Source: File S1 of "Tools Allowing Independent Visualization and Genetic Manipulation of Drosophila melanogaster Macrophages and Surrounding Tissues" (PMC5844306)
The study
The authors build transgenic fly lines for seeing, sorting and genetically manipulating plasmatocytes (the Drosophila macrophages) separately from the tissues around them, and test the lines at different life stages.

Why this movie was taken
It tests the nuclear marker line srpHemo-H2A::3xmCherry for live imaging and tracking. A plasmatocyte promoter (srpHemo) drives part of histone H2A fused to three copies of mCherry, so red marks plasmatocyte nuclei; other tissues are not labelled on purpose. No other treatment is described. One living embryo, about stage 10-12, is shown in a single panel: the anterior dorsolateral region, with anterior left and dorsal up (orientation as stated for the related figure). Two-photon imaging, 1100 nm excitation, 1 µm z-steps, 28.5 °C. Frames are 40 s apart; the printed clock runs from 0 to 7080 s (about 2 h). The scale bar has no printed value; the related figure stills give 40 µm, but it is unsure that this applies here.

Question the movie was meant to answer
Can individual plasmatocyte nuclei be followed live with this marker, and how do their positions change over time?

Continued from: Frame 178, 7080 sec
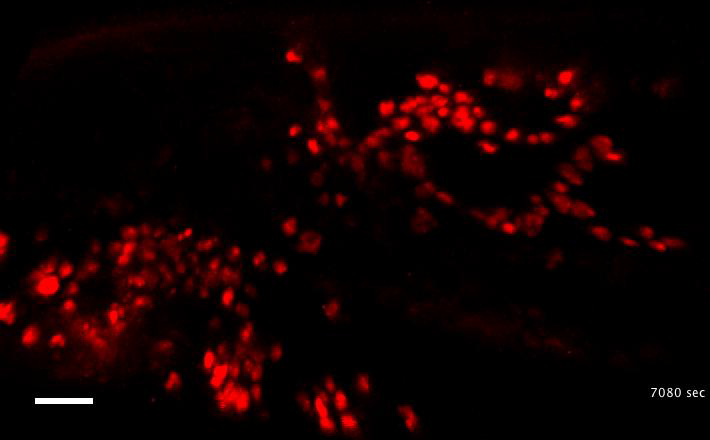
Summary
Plasmatocytes leave the head mesoderm and colonise the embryo. In other work, Pvf signals and tissue resistance shape their routes [PMC8735623]. At 0 s most nuclei crowded the ventral head, with a dorsal fan and a ventral group at its posterior side. The ventral group strung out first. Its leader moved about two scale-bar lengths posteriorly by 2040 s, stalled, very probably divided at about 3640 s, and its daughters gave back roughly half of that distance by 7080 s. The fan's posterior edge was held until about 2600 s, when one cell passed it. Others followed along nearly the same line, forming a file by 3720–4280 s. This fits a pioneer opening a tissue-limited route, though a shared cue would also explain it.

The file advanced in bursts, stalling around 4560 s and 5280–5680 s, then surging by 6200 s. A second strand ran above it, and by 7080 s the two nearly encircled an unlabelled region, probably tissue near the germband. Between the file and the ventral chain, a faint granular band, probably deeper plasmatocytes, also crept posteriorly. Meanwhile the head core loosened and some nuclei moved anteriorly.

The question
The movie answers the question partly. Isolated nuclei can be followed live: the ventral leader from 320 s through its division to two daughters (for example 2040 and 3840 s), and the dorsal leader from 2600 to 4280 s. Positions change from one head-centred mass (0 s) to a dorsal file and strand plus a stalled ventral chain (5680 and 7080 s), with advances, stalls and reversals on the way. Identity is uncertain in the head core, in crowded fan episodes (1240 and 2120–2240 s), where file leaders overlap (4480–4600 s) and where nuclei change depth. No computed tracks are shown, so tracking accuracy remains untested. Absolute speeds are unsafe without a confirmed scale: a field about 250 µm wide, typical of later two-photon work with this marker [PMC8735623], would make the bar about 20 µm, and the dorsal leader's 0.11 bar per minute (3720–4280 s) would then match the published 2.2 µm per minute for head and yolk [PMC9194793].

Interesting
First, the fan waits, then one nucleus passes its edge and others follow in file (2600–4280 s). This could mean the pioneer lowers tissue resistance. I am moderately sure of the sequence, less of the cause. Label the ectoderm and mesoderm in another colour, ablate the pioneer and measure followers' delay.

Second, late in the movie the ventral leaders, the group behind and the rear cluster all sit farther anterior (5680 to 7080 s, about 0.6 of a scale-bar length for the leaders), while the fan shifts posteriorly. Faint background in the posterior ventral trunk drifts anteriorly at a rate that would account for a similar distance, whereas the faint band moves the other way. Tissue is therefore probably carrying the ventral cells, which makes them a poor stationary reference. The shift is clear; the cause is likely but unproven. Image a ubiquitous nuclear marker and subtract local tissue motion from tracks.

Third, plasmatocytes very probably divide while dispersing. The ventral leader condenses (3160–3240 s), thins to a plate (3560–3600 s) and splits into two equal parts (3640–3840 s); two head nuclei split similarly (2160–2240 and 3080–3120 s). I have high confidence in the first and moderate in the others. Migration stops during the first division, so mitosis may account for some stalls. Use faster, finer z-stacks with a spindle or cell-cycle reporter, and compare speeds before and after division.

